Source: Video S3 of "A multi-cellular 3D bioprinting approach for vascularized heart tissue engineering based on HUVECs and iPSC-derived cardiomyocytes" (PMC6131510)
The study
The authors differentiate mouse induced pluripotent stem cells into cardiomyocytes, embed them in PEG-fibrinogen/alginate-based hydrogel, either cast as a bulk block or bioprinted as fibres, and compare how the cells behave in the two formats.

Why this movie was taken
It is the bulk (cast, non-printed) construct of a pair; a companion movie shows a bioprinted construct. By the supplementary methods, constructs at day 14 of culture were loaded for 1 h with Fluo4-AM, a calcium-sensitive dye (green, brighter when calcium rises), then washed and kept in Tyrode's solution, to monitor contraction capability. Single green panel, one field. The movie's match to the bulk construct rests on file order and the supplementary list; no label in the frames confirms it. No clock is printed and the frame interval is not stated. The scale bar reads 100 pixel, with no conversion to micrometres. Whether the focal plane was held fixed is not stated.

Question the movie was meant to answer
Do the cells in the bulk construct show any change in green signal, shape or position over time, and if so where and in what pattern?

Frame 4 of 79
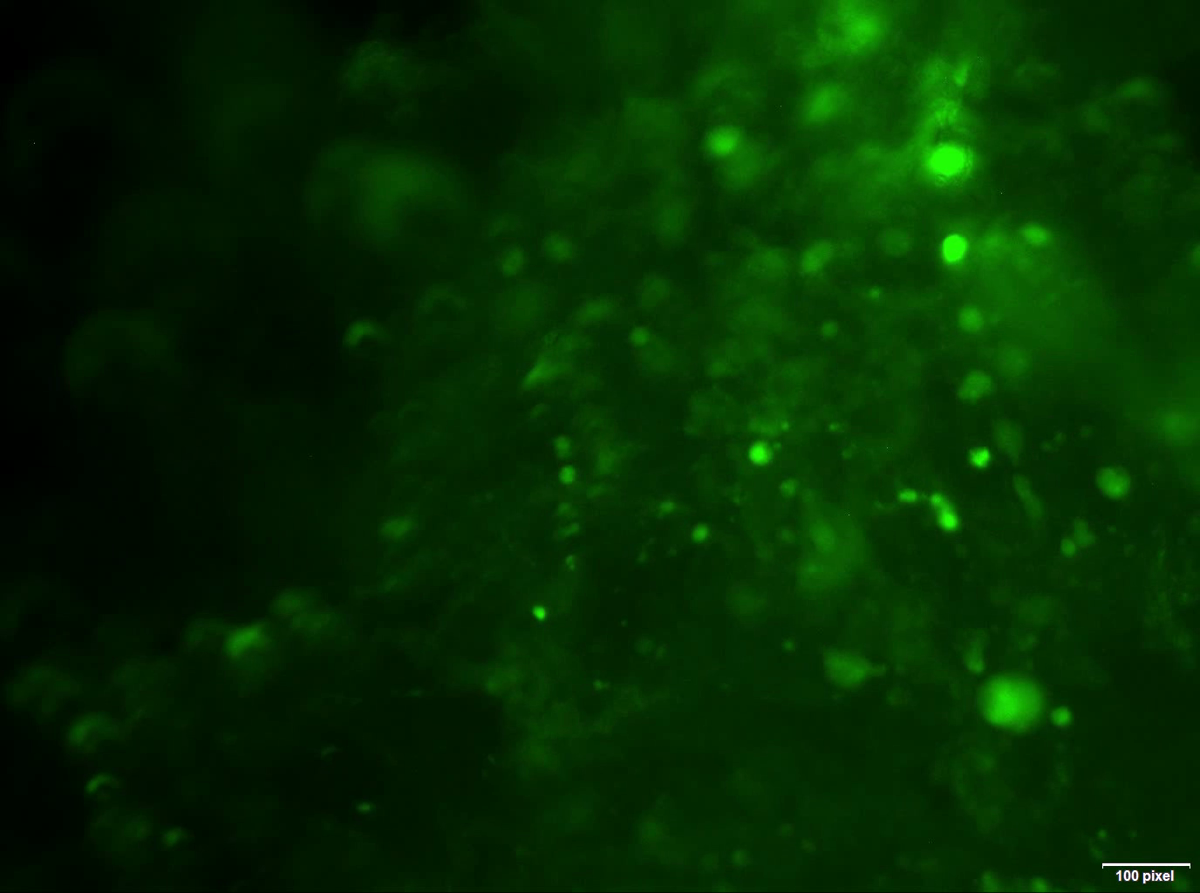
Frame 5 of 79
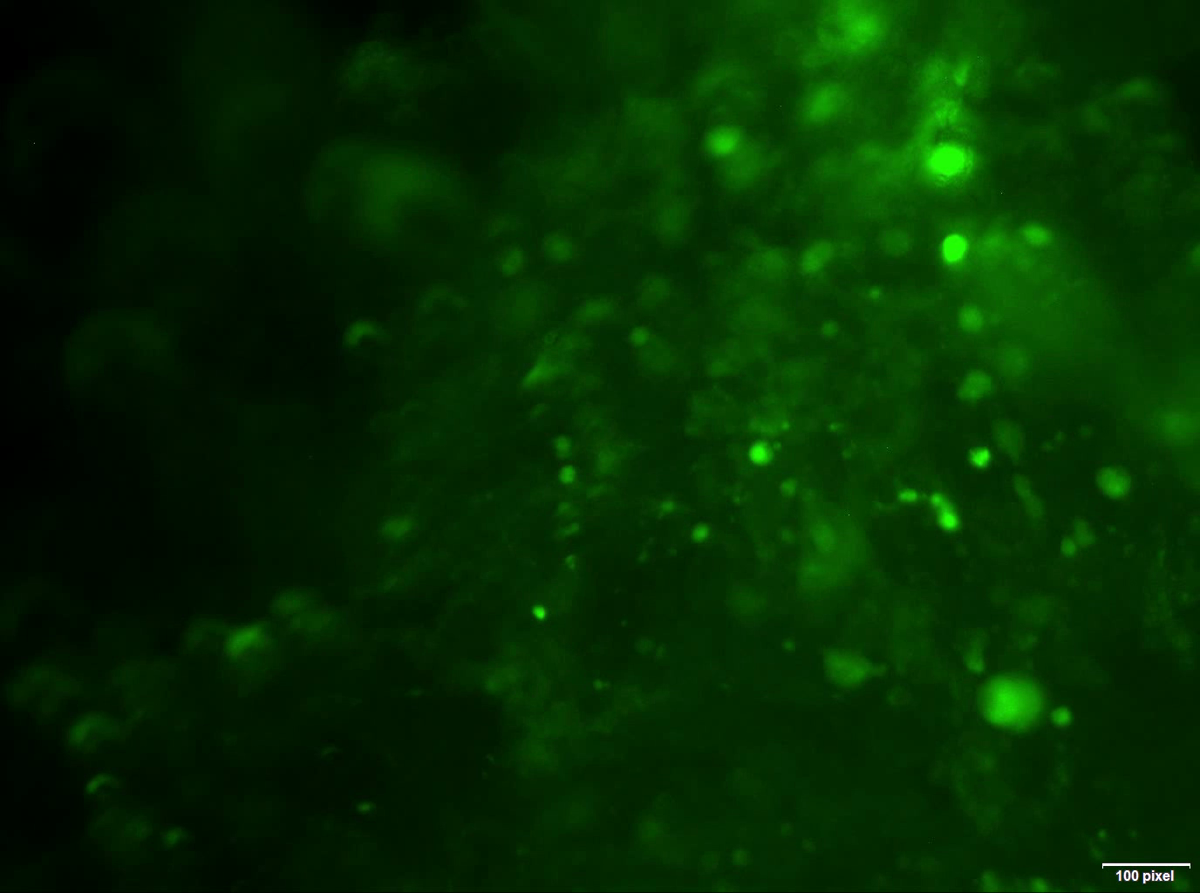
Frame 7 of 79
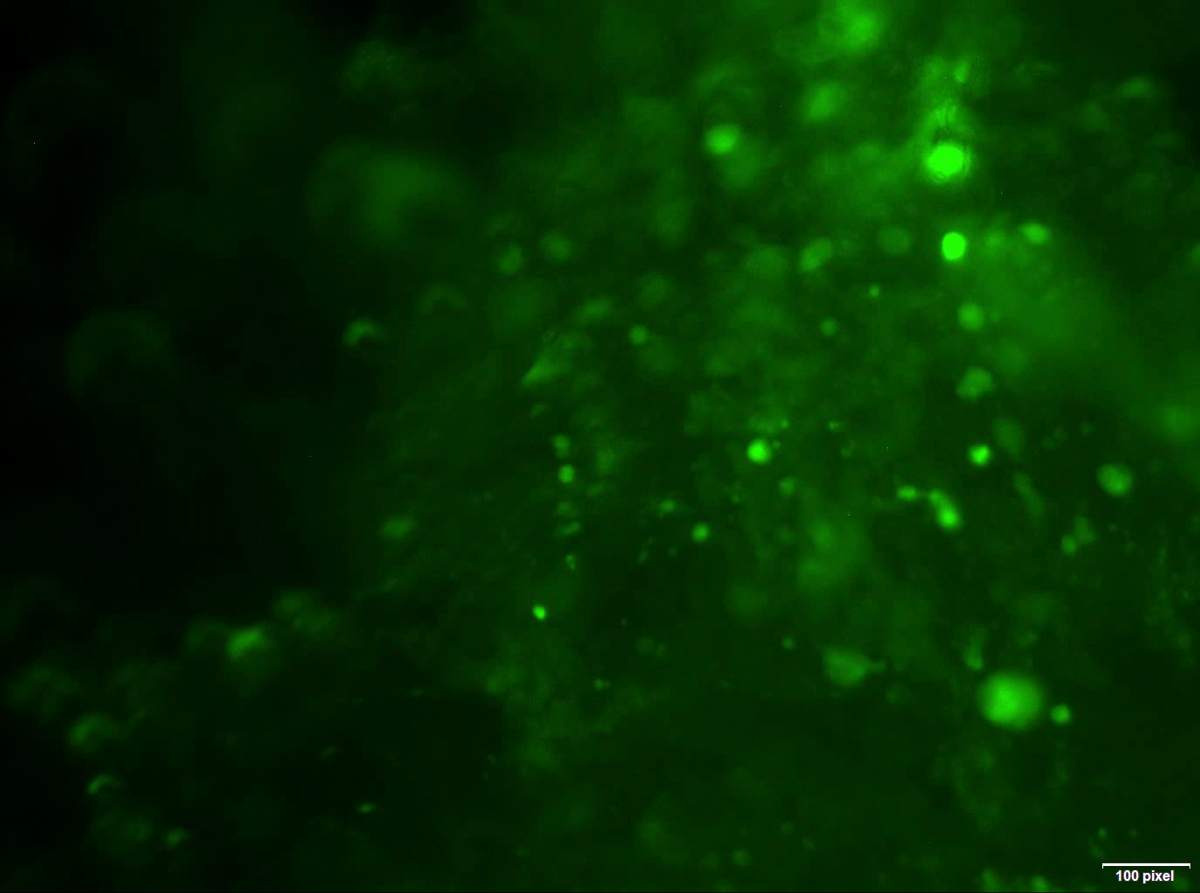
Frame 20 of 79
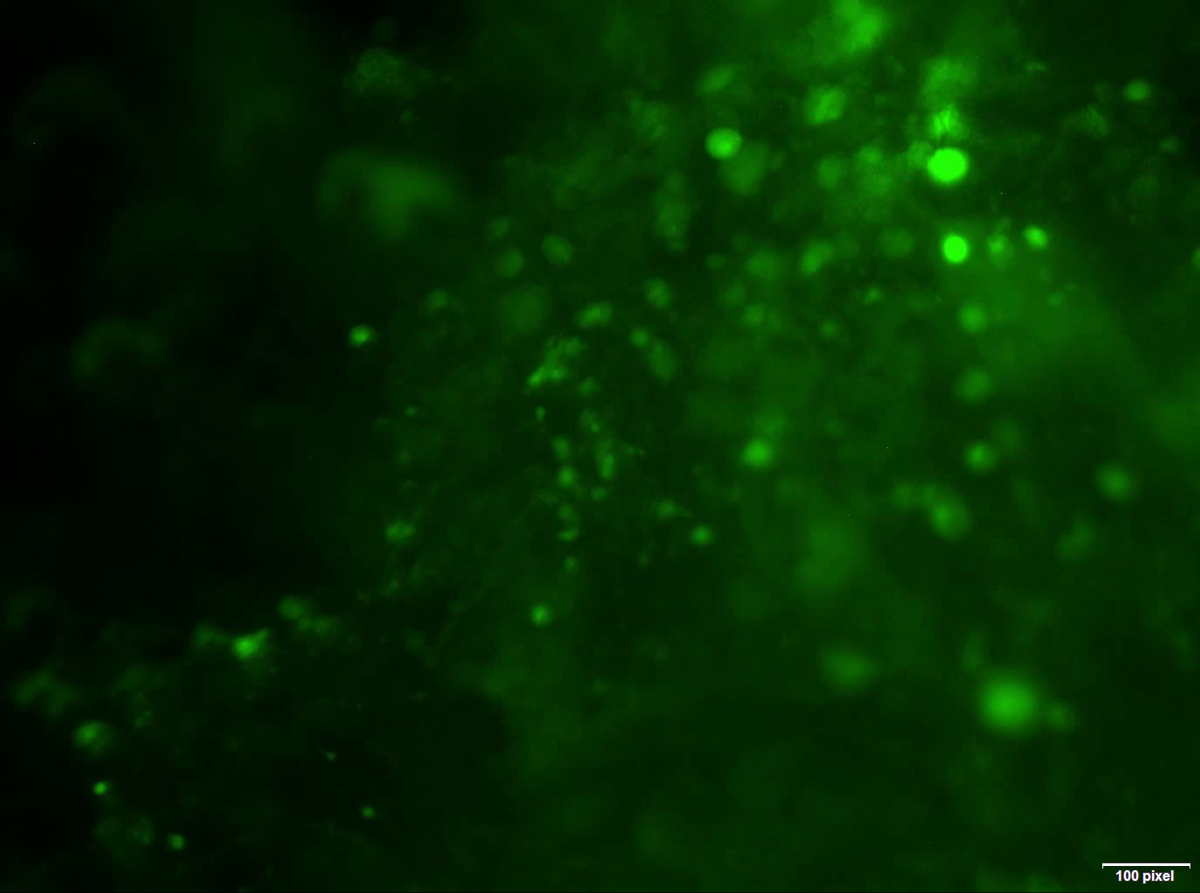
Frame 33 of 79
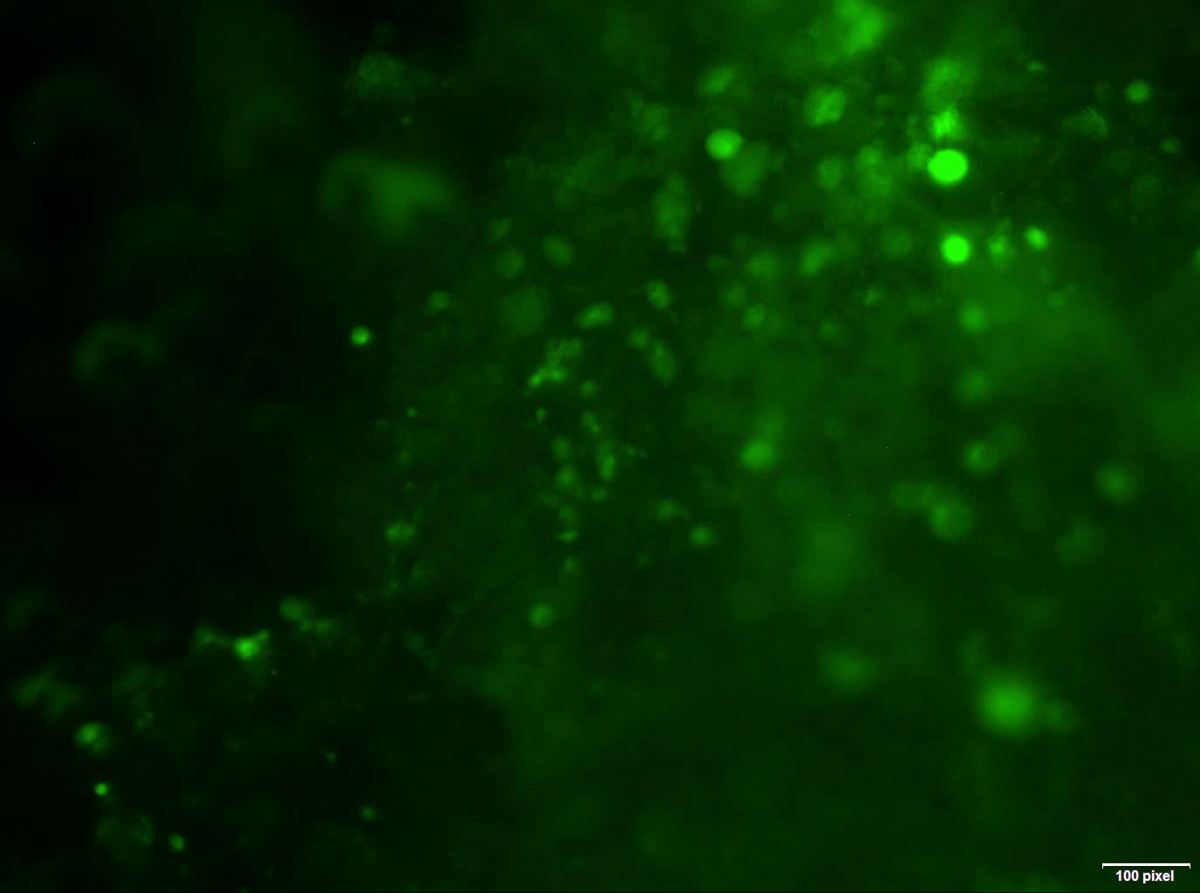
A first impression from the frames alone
Two beating groups slip past one another through most of a cycle, then stay nearly aligned for the last beats. Seen: edge flashes fall near frames 4, 11, 17, 23, 29, 35, 41, 47, 53, 59, 65-66, 72 and 78. Cell-rich beats fall near 7, 13, 19-20, 26-27, 32-33, 39-40, 46, 52-53, 59-60, 65-66, 72 and 78-79. The edge lead grows from about two frames until the groups are well out of step. From about frame 59 to the end they stay within about a frame. A constant 6-frame edge cycle against a 6.6-frame one would have kept slipping. Known: weakly coupled oscillators can drift and then lock, and cardiac groups can couple electrically or mechanically. Inference: the late near-alignment could be weak entrainment within one gel, or the edge rhythm may simply have slowed by chance. About four near-aligned beats cannot decide between these.

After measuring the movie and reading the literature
Two beating patches in one gel drift past
In one block of gel, two neighbouring patches of lab-grown heart cells keep separate calcium rhythms across a narrow border; they drift out of step and back, and the matched beats at the end look like two unlinked clocks passing rather than locking.

The bulk gel beats to two clocks. A dim area at the left edge brightens by about a quarter every 6.16 frames (13 flashes timed); the rest of the cell-rich field brightens by about a tenth every 6.61 frames (12 beats timed). The maps are complementary and one component replaces the other over about 100 pixels. Drift, focus and repeated frames do not explain this: the signal lies in flat gel, no frames repeat, and the one jump at frames 11-12 was modelled. The supplement's own still, titled Bulk CMs, shows this field.

The decisive experiments, pacing one patch or recording for minutes, cannot be done from this clip. What can be tested is whether the late alignment looks like locking. It does not. All four last beats fall within one frame, as the first reader saw, but in all four haze regions the lag still slides by 0.32-0.37 frame per beat, with an error near 0.05. The reader argued that constant periods would have kept slipping; they did. Independent simulated clocks end aligned like this in 17-38% of runs, depending on jitter, and then slide at the observed rate. The same test does detect locking: with a simulated coupling strong enough to lock, 93% of runs end aligned and only 1% still slide this fast.

Several measurements lean the other way. The edge interval lengthens from 6.00 to 6.27 frames as the beats meet, and it varies with phase at p 0.03. Allowing for three tests gives 0.07; allowing for slow wander in the edge period gives about 0.2. The edge was also equally slow at the start, two frames out of step. Coupling too weak to lock therefore remains possible, since simulations with it resemble the data about as well as those without. Landmarks on both sides move with beats, so a mechanical route is open.

My earlier statement of a one-frame sweep through the haze is narrowed: fitted onsets differ by 0.12-0.44 frame. Whether the border is a conduction block, a gap, or two depths in the gel is untested. One bioprinted movie shows one shared rhythm in four patches; one movie of each kind supports no comparison.

Cardiac spheroids overtaking one another in phase, then synchronising when truly linked, are published. What remains is one clear example of two neighbouring rhythm domains inside a single cast gel, not reported in the source paper. Late entrainment is not supported.

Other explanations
1. Weak influence of the haze on the edge, too weak to lock: about 14%. For: phase-dependent edge interval at uncorrected p 0.03; landmarks on both sides of the border move with beats, so a mechanical route is possible. Against: correction removes significance; edge equally slow in its first three intervals at another phase; no phase repeats. 
2. True late locking: about 3%. For: 4 of 4 last beats within one frame. Against: the lag slope is about six errors from zero in 4 of 4 haze regions. 
3. Slow period drift of the edge by chance, focus change, temperature or caffeine: contained in the best explanation. The supplement says 10 mM caffeine was added in these experiments but not in which clip. 
4. False second rhythm from motion, focus, compression or scattered light: under 3%. Flat gel carries the signal; domains are complementary; cross-signal was fitted jointly. Scatter may still bias border pixels when the trains overlap. 
5. One rhythm with variable delay: about 1%. 13 edge beats against 12 haze beats in the clip, with slip through about 80% of a cycle.

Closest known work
PMC8313529 (opened), nearest: two non-touching cardiac spheroids beat independently, one repeatedly overtaking the other in phase, then synchronise when mechanically linked. Same: phase overtaking between two heart-cell groups. Differs: separate spheroids, compression applied, real capture shown. Left as new here: only that such overtaking occurs between two neighbouring domains of one cast cell-laden gel (one example). 
PMC8178324 (opened): two clusters with different intervals share a slower one after days of contact. 
PMC3123623 (opened): single cardiomyocytes joined by fibroblasts gain and lose synchrony. 
PMC4022488 (opened): slow period noise switches neuron hybrid circuits between locking and slipping; locking required 20 or more cycles within +/-0.1 phase, a standard four beats cannot meet. 
PMC4710702 (opened): regional Ca2+ synchronisation of iPS-cardiomyocyte clusters varies with culture history; not hydrogel. 
PMC13271624 (opened in part): more Cx43 improves synchrony. 
PMC12900431 (not opened): phase response curves of cardiomyocyte spheroids.

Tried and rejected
First onset fit failed for three haze regions; replaced by a smoother kernel with cross-signal. A lower-right region timed poorly and was dropped. Motion mixes both rhythms and was not used for timing (after a failed). Phase dependence of slip (p 0.13-0.34) and of haze interval (p about 0.9): none. A one-frame right-to-left sweep from Fourier phase was narrowed: fitted onsets give only 0.12-0.44 frame delay relative to the right-hand haze, so most of that phase shift is waveform shape. Codec cause: main-file sharpness dips about every 10 frames, not 6 or 6.6. In S2 the 12-frame spacing could coincide with encoding, but a control region does not flash.

